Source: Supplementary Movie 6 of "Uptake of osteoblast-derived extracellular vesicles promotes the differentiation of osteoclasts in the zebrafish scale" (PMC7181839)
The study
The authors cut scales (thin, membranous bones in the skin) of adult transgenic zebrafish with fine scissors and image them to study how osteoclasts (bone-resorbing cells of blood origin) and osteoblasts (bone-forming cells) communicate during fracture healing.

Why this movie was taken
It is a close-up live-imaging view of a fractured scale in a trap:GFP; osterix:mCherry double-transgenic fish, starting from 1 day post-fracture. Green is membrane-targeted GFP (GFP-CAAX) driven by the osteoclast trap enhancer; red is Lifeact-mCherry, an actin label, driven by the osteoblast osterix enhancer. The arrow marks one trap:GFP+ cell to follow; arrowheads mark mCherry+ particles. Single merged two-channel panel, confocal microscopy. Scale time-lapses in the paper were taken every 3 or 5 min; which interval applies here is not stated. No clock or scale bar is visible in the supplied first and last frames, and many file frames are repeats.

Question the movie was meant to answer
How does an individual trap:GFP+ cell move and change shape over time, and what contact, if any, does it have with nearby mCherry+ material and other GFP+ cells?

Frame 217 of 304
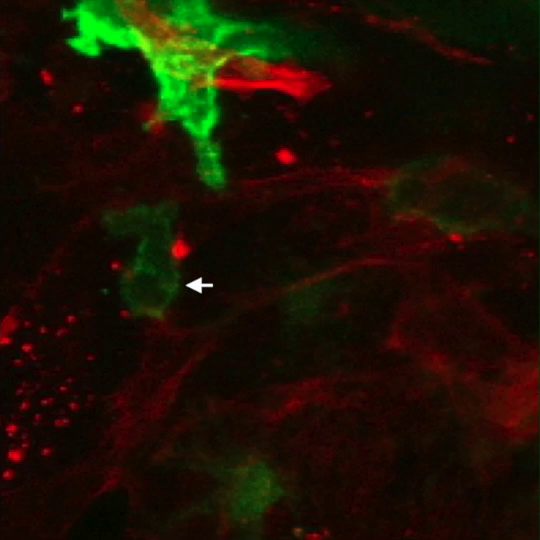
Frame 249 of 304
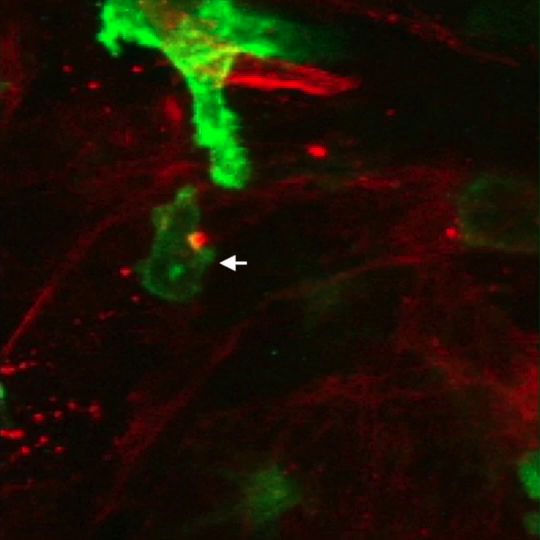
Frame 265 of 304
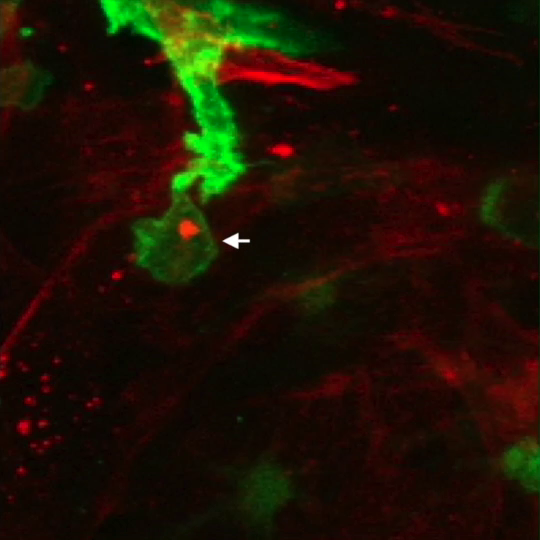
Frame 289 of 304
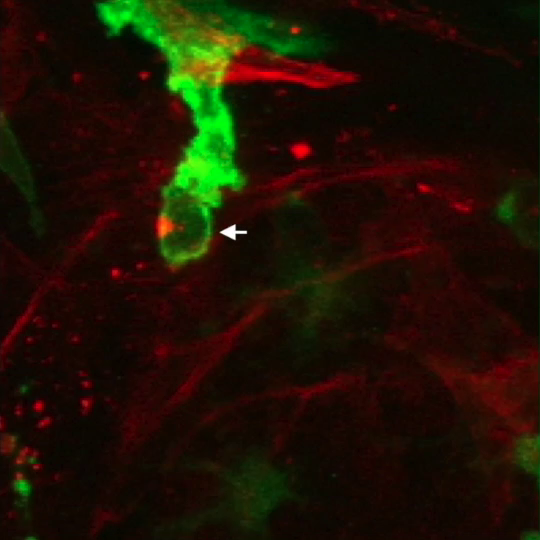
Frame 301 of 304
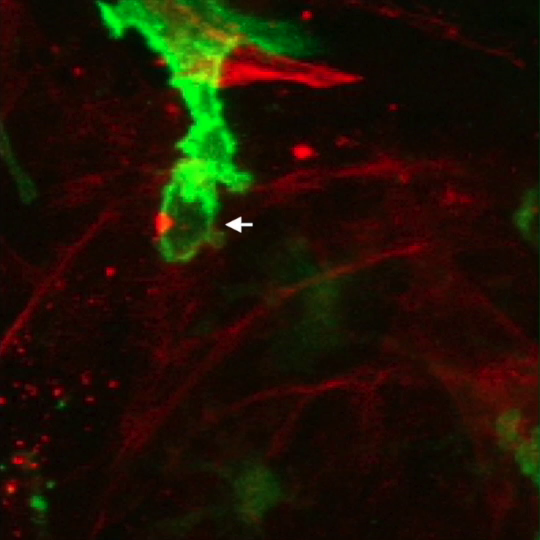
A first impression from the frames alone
The particle crosses the followed cell from one flank to the other while contact with the neighbour forms. At 249-258 the particle sits on the flank nearest the arrow. At 265-283 it lies well within the outline, and at 289-301 it bulges at the opposite flank. It shifts across the cell and relative to the surroundings, so cell sliding alone does not explain it. It could be internal cargo transported and pressed against the far membrane, a particle moving on the cell surface by cortical flow, or a particle riding another cell at a different depth. Crossing and leaving at the far side would mean transit rather than retention, which would change the engulfment reading.

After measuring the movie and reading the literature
Large osteoblast fragment crosses one osteoclast in projection
In one cell in one movie, a 3-micrometre red osteoblast-derived body shifts from one side of a young bone-resorbing cell to the other and ends partly outside its outline, so overlap in this flattened movie does not show whether the body was swallowed.

What cannot be tested comes first: this is a merged Z-projection, with no depth views and no phagosome marker, so whether the red body lies inside or outside the osteoclast's membrane, and what moves it, are undecided. The count is one particle, one cell, one movie, seven images.

A young osteoclast in a healing zebrafish scale meets a much brighter neighbour. A red osteoblast-derived body about 3 um wide, near it since early in the movie, changes sides as contact forms. That crossing is seen. File frames repeat; the real images are about 3 min apart by Fig. 4. The body goes from 0.98 of the way across the cell to 0.05, and from 28 px right of the cell-body centre to 24 px left, about 9 um in 15 min. Filaments hardly move horizontally after frame 257. But at 257-265 a cell-free punctum jumps 50 px, so the first step may be tissue slip. From 265 on, the body moves left while that punctum and the cell move right, though a small punctum on the left also drifts 7 px left.

Is it enclosed? Against enclosure: at 249 green forms a crescent on the cell-facing side only; at 265-273 there is no bright ring; in both end images, 289 and 297, the outer edge passes beyond the green, where green is at background. The overhang is on opposite sides at 249 and 297, so a fixed colour offset does not explain it. In Movie 3, rear-pressed cargo in one isolated cell shows green just outside the red in 11 of 12 profiles, the other running off the image. The body also overlapped the cell at 161 and 185 and was then back on its flank.

For enclosure: green covers most of the body at 257 and is high on its centre at 281 and 289; most of it still overlaps the cell at the end (0.91, 0.71). Saturated red appears to suppress green in this file, and Movie 3 red looks thresholded, so a dim rim could be missed here.

I favour a surface-held or incompletely cupped body, at about even odds. Internal cargo under an undetected membrane is the main rival. Transit and release are not shown: the body is still attached at the end.

The paper's uptake evidence concerns small particles at 27-42 min, with the large body outside in the single plane; this does not overturn it. The nearest opened paper is on Drosophila macrophage engulfment; the passage itself is what is left as new. Xz views of the original stack would settle it.

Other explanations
1. Internal cargo moved and pressed to the far membrane, thin rim not detected: about 28%. For: within outline at 265-281, green on it at 257, 281, 289; isolated osteoclasts carry red masses at the rear. Against: no ring at 265-273; no outer green in 2 of 2 end images.

2. Particle in another layer or on an unlabelled cell, sliding past: about 13%. For: tissue jump at 241-249, layer slip at 257-265, small left punctum also drifting left. Against: at 265-297 it moves opposite to the bright cell-free punctum; it has stayed near this cell since early in the movie, with a crescent at 249.

3. Taken in, then expelled (true transit): about 8%. For: within outline, then protruding opposite. Against: no closed compartment seen, and the particle is still attached at the end.

4. Stage drift, repeated frames or colour offset alone: about 1%. Against: filaments nearly still after 257; red exceeds green on opposite sides at different times.

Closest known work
Nearest opened: PMC7262594 (passages). Drosophila macrophages in vivo envelop corpses with lamellipods or draw debris in with filopods. Same: a phagocyte handling large debris. Different: ends in uptake, other cell type; no flank-to-flank passage in the passages read. What is left as new: this passage, in one zebrafish osteoclast-lineage cell.

PMC7181839 (source, opened): same movie; claims uptake of small particles; does not describe the large body crossing.

PMC8873258 (opened, passages): mouse intravital imaging of osteoblast vesicles; not osteoclast handling of a 3 um body.

PMC5299216 (abstract only): beads on fibroblast lamellipodia carried rearward by actin.

PMC12849310 (abstract only): particles on detached Dictyostelium did not move with cortical flow, which speaks against assuming it here.

PMC13142426 (abstract only): phagocytic cup closure in macrophages lacking myosins 1e/1f.

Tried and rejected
Whole-cell segmentation with fixed cuts truncated the cell at several frames (217-241, 273), so its areas are not used; row-wise edges and body centroid replaced it. Its overlap fractions are quoted only at frames without a visible cut. Phase correlation gave spurious jumps in some early frames and one region at 265-273, so puncta were tracked too. The green dip at 273 was not used alone, because saturated red appears to suppress green (G 0 on the particle at 241, background about 8) and bright green suppresses red; the size of this effect was not measured. Particle area change was not read as digestion, because red is clipped. Cortical flow was not tested. Searches found no report of the same event; they cover titles and abstracts only.

